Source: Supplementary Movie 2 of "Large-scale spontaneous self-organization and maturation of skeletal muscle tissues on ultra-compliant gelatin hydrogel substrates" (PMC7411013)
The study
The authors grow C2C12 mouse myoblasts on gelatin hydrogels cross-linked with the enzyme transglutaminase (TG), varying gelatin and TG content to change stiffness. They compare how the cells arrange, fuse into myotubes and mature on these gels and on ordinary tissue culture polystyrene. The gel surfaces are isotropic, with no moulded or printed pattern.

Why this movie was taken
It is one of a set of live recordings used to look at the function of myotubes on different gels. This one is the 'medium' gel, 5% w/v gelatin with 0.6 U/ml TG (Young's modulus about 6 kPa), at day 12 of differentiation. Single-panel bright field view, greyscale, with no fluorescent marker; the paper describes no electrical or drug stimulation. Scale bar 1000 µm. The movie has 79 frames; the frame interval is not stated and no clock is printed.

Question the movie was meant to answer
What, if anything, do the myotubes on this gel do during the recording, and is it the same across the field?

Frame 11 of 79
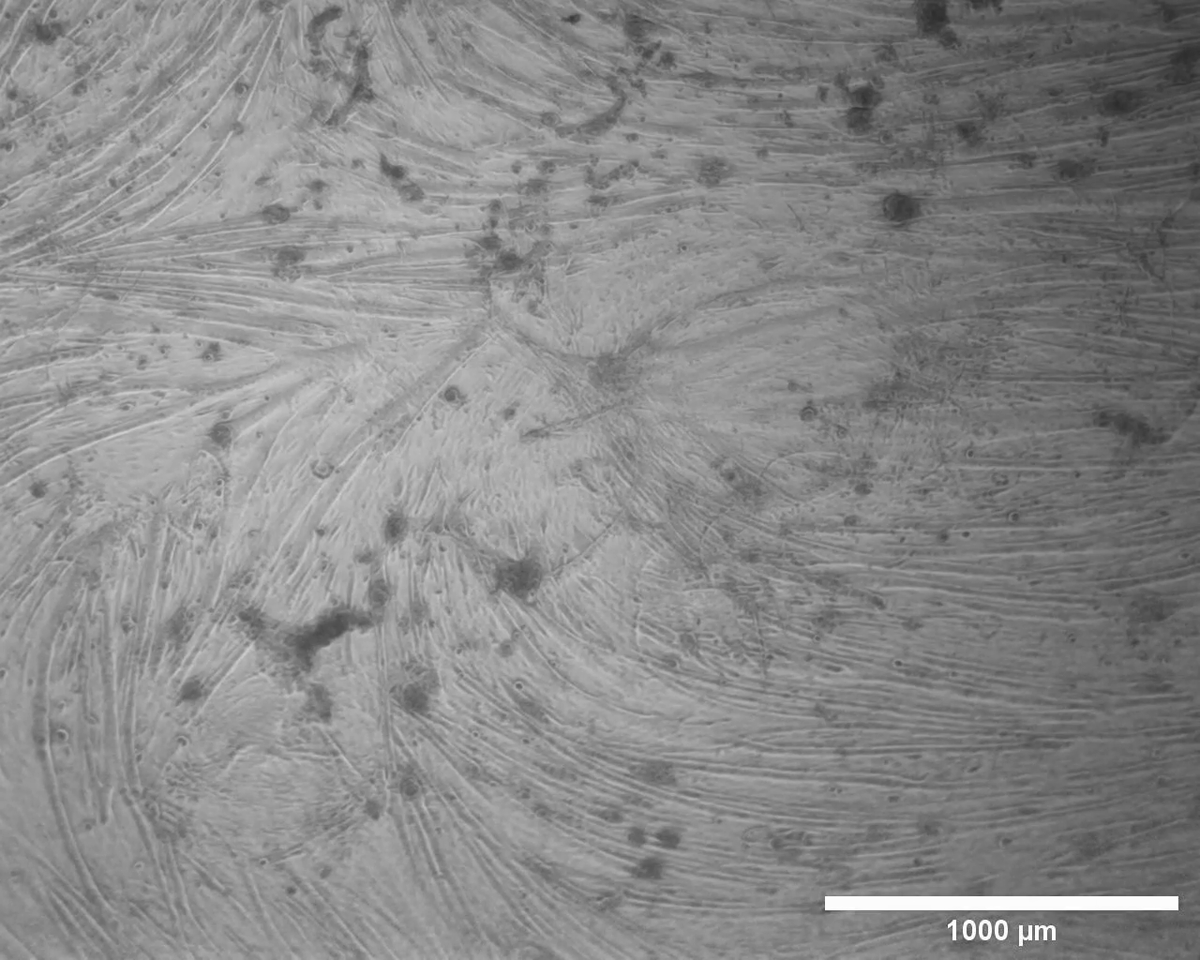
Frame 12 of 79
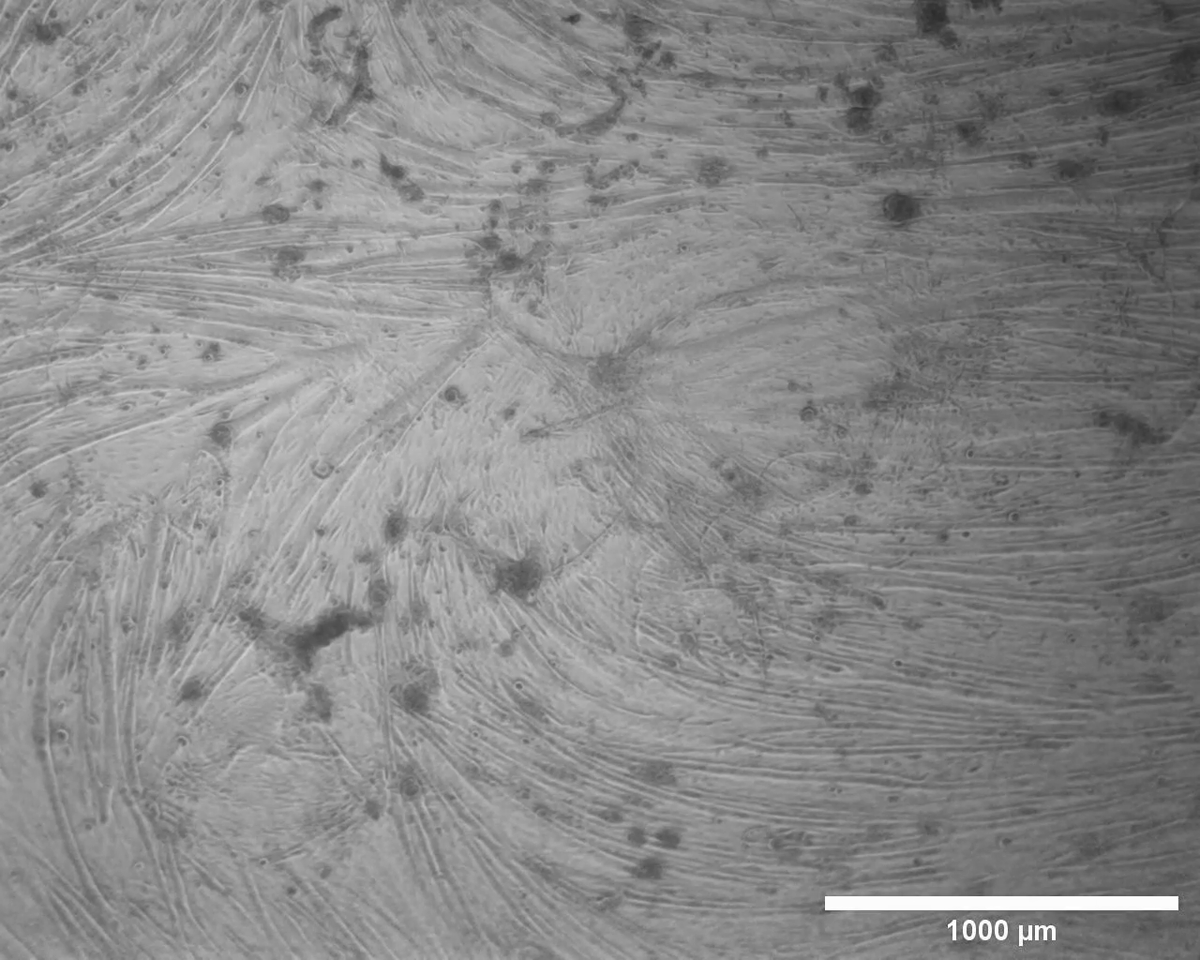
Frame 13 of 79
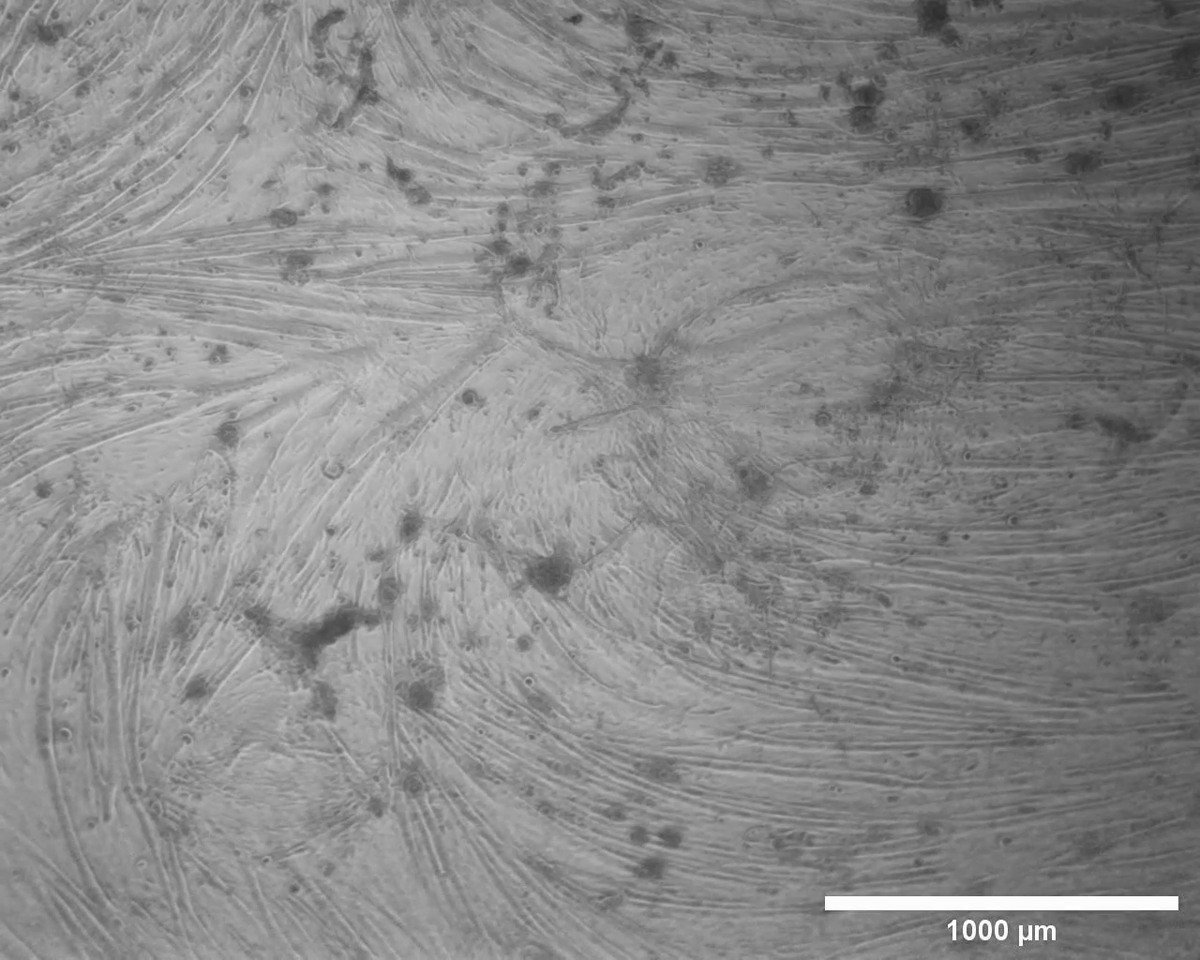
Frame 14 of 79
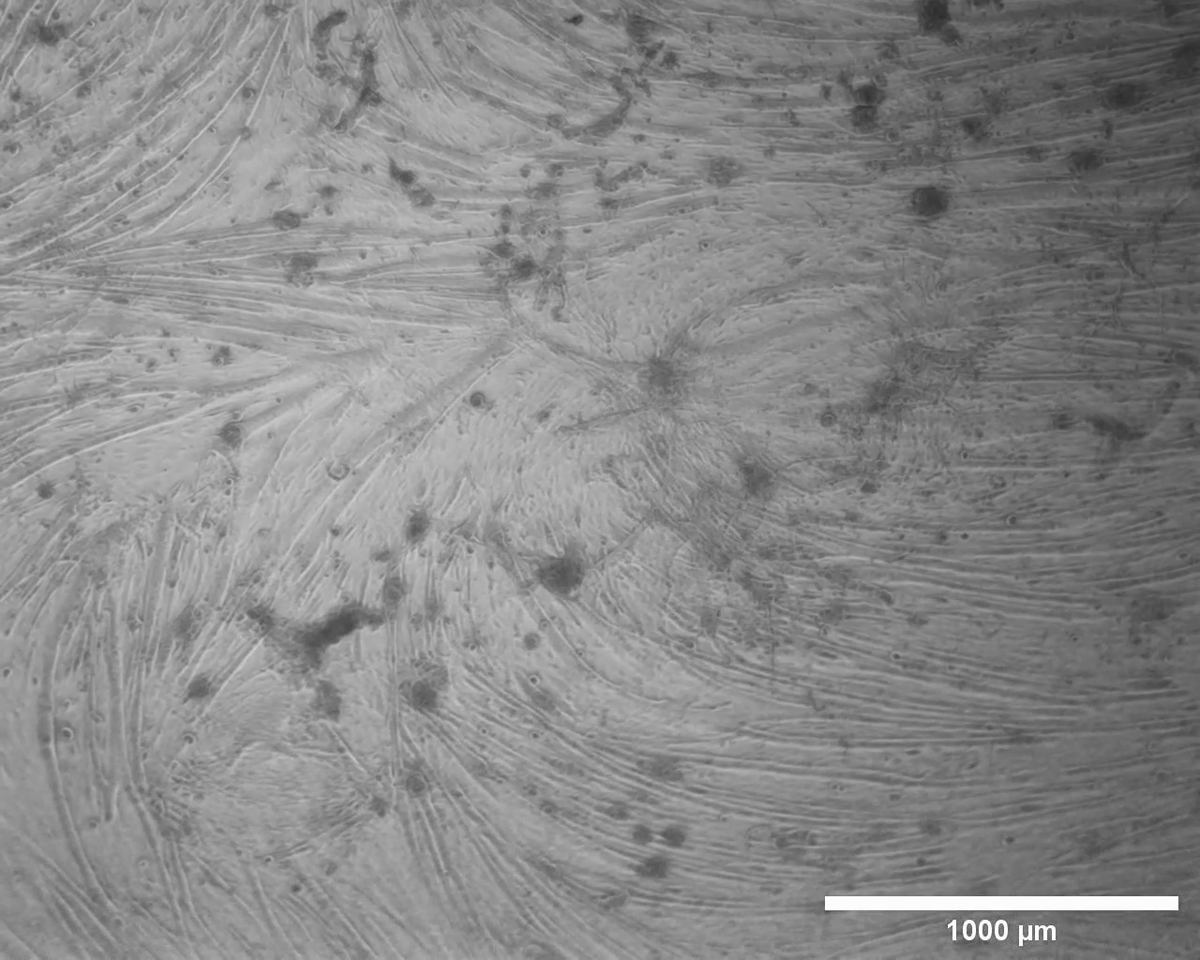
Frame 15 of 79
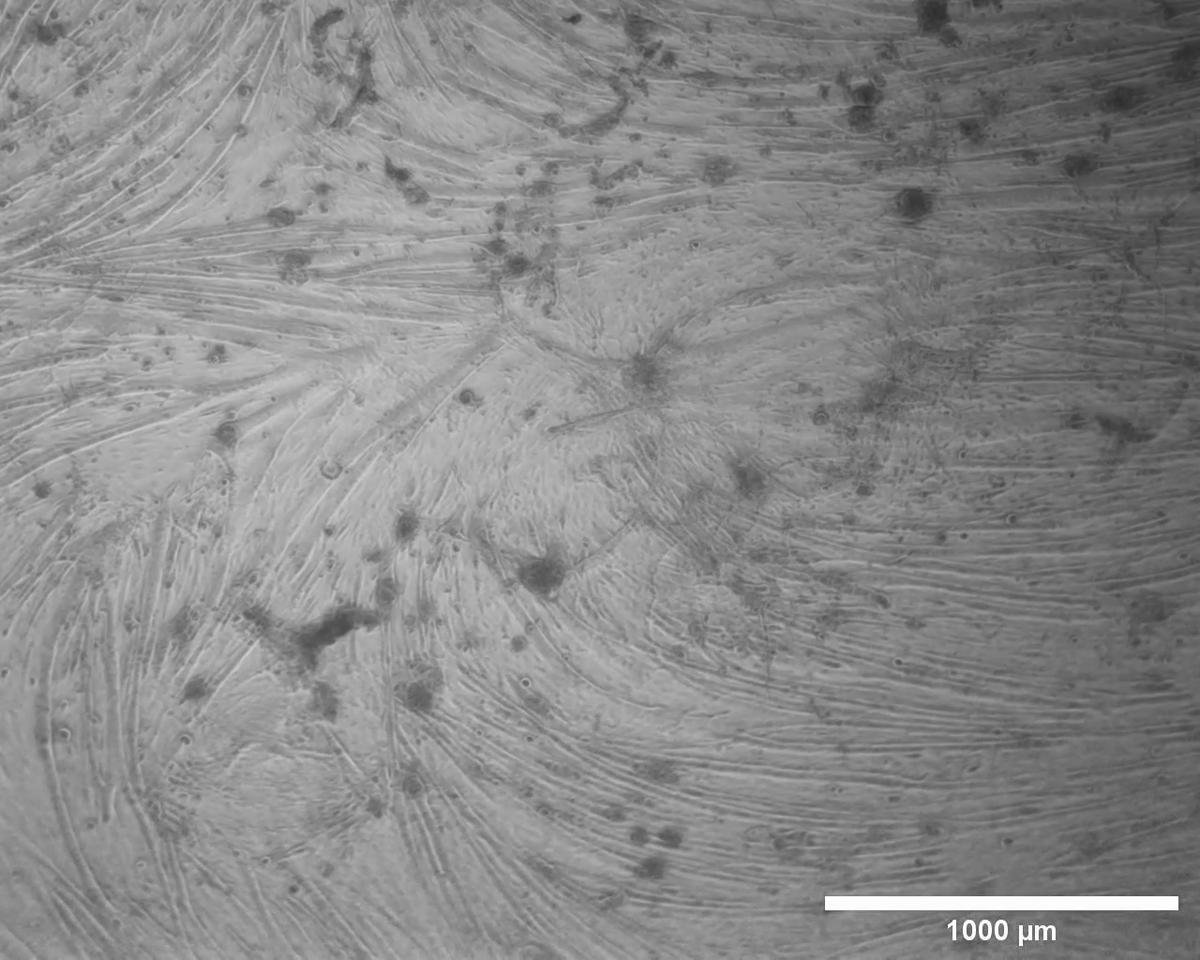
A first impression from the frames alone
A beat of about eleven frames is not reset by large pulls from neighbouring groups. Seen: small reversible pulls of similar size (about 12-18 µm) recur near frames 3, 25, 36, 47, 58 and 69; a weak shift at frame 14, overlaid by the first central twitch, fits the same series. Central twitches (13-16, 19-23, 59-62) and lower twitches (18, 37-38, 71) fall at different phases of this cycle and drag nearby tissue, yet the next pull comes on schedule to within about one frame. Inference: these myotubes have their own rhythmic excitability and are weakly coupled, mechanically and electrically, to their neighbours. A pacemaker-like skeletal group beside irregularly firing groups in one unstimulated culture is not explained by the background. The regularity also counts against mechanical triggering as a general rule here.

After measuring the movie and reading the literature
A steady muscle-cell beat survives neighbours' tugs
In one movie of unstimulated mouse muscle cells, a group just outside the picture tugs on the sheet every 11.1 frames with very steady timing (7 of 7 expected beats), while other groups twitch at other times; only one of its six intervals tests whether a strong mid-cycle tug resets it, and in that one the beat moved by about 0.2 frame at most.

Two things cannot be tested with this material: what drives the rhythm, since there is no voltage or calcium record and the source is out of view, and general independence from neighbours, since only 1 of 6 beat intervals holds a strong mid-cycle pull.

What is seen is clear. The sheet of myotubes does not behave as one muscle. Displacement tracking separates four contractile groups: a powerful central one, one at the lower left, one at the top, and one whose pull points off the lower right edge. The last pulls at frames 3, 25, 36, 47, 58 and 69-70, moving lower-right tissue about 11-14 µm on average and about 20 µm at the edge. Fitted onsets give a period of 11.14 frames with residuals of at most 0.06 frame, near measurement error. A seventh beat, hidden at frame 14 under the first central twitch, was recovered with templates from a central twitch that has no edge beat; the fit fails without it and decoy fields do worse. Its estimated onset is within 0.1 frame of prediction, though central onsets leak somewhat into the beat template (frame 59). The pull fades to 0.1-0.3 px across the top and brightness does not follow it, so stage and lamp artefacts are excluded.

The interpretation is partly supported. The first central twitch coincides with an edge beat; the third, like two lower twitches, comes 1-2 frames after one, when a cell may be refractory (inference). The top twitch barely moves the lower right. In the informative interval, 14 to 25, the beat came within about 0.2 frame of schedule. One fit hints at a 0.15 frame delay there, another shows none; simulated shifts of 0.25 frame are recovered. The visible edge tissue was mainly carried along, with about 0.3 % horizontal strain. So full reset is excluded once, and weak coupling is plausible, not shown. Four of seven neighbouring twitches start close to an edge beat, but clustering is not significant.

In 0 of 3 other movies is there a comparable regular group; their motion is dominated by one mode with irregular intervals.

The source paper reports spontaneous contraction and disclaims stringent analysis; I found no timing. The nearest paper opened, PMC3280324, already describes regular regional beating of C2C12 cells. PMC5095645 shows spontaneous firing and infers coupling; PMC5797104 says cardiomyocytes need minutes of driving to be paced. What is left as new is a precise measurement of one group and one informative interval: a new case of a known kind.

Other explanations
1) Reset or a small phase delay does occur but was hardly tested: 1 of 6 intervals is informative, the source is off view and may have been barely stretched, and one fit hints at a 0.15 frame delay. Against: the other fit shows none; a full reset is excluded in that interval. About 50 % as a limit on the coupling claim; compatible with the best explanation.
2) An undescribed external periodic drive (pump, vibration, pacing) with only D responding. For: variation near 0.5 %. Against: one localised field, no drive mentioned in the text passages read, no such rhythm in the other 3 movies. About 7 %.
3) Stage, focus, illumination or codec artefact. Against: localised field, near-zero displacement in the top row, brightness not following. Under 1 %.
4) D triggers the other groups: 4 of 7 onsets fall from 0.2 frame before to about 2 frames after D onset. Against: three D beats (3, 25, 47) have no follower and phase clustering is not significant (p about 0.67). About 10 %; suggestive only.
5) D is the visible end of a wider regular group outside the view. Not excluded, about 12 %; it only moves the pacemaker.

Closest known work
Nearest: PMC3280324 (passages opened) states that C2C12 contractions are twitch-like with a regular frequency, one cell or a region pulsing synchronously for a short period. Same: regular regional C2C12 beating. Left as new: a measured period and jitter in one group, neighbours firing at other times, and one informative reset interval.
PMC5095645 (passages opened): cultured rat myotubes fire spontaneous action potentials in concomitant bursts; hyperpolarisation lowers the frequency of subthreshold potentials. Same: intrinsic excitability. Differs: authors infer coupling between myotubes, which speaks against assuming independence; no steady beat beside independent groups in the passages read.
PMC4273590 (passages opened): denervated fibres fibrillate by spontaneous sodium channel activation, citing Purves and Sakmann 1974. Regular fibrillation is established knowledge, but this paper calls its frequency random; not a test.
PMC5797104 (passages opened): cardiomyocytes on gel are mechanically paced only after about 15 minutes of driving, so no reset after single pulls is unsurprising. Differs: cardiac cells, periodic probe.
PMC11141631 (passages opened): C2C12 alignment; no twitch timing in the passages returned.

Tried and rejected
First tracking call failed on a library argument. A single central template left larger residuals at onset frames, so templates from the D-free second twitch were used. Centroid timing was rejected: frame windows and overlap with B distort it. Stage motion and brightness rejected. Phase locking of other twitches to D tested and not significant. Reset could not be tested in the other movies. Ten literature searches found no quantified phase or reset study of spontaneous skeletal myotube groups; a limited search.

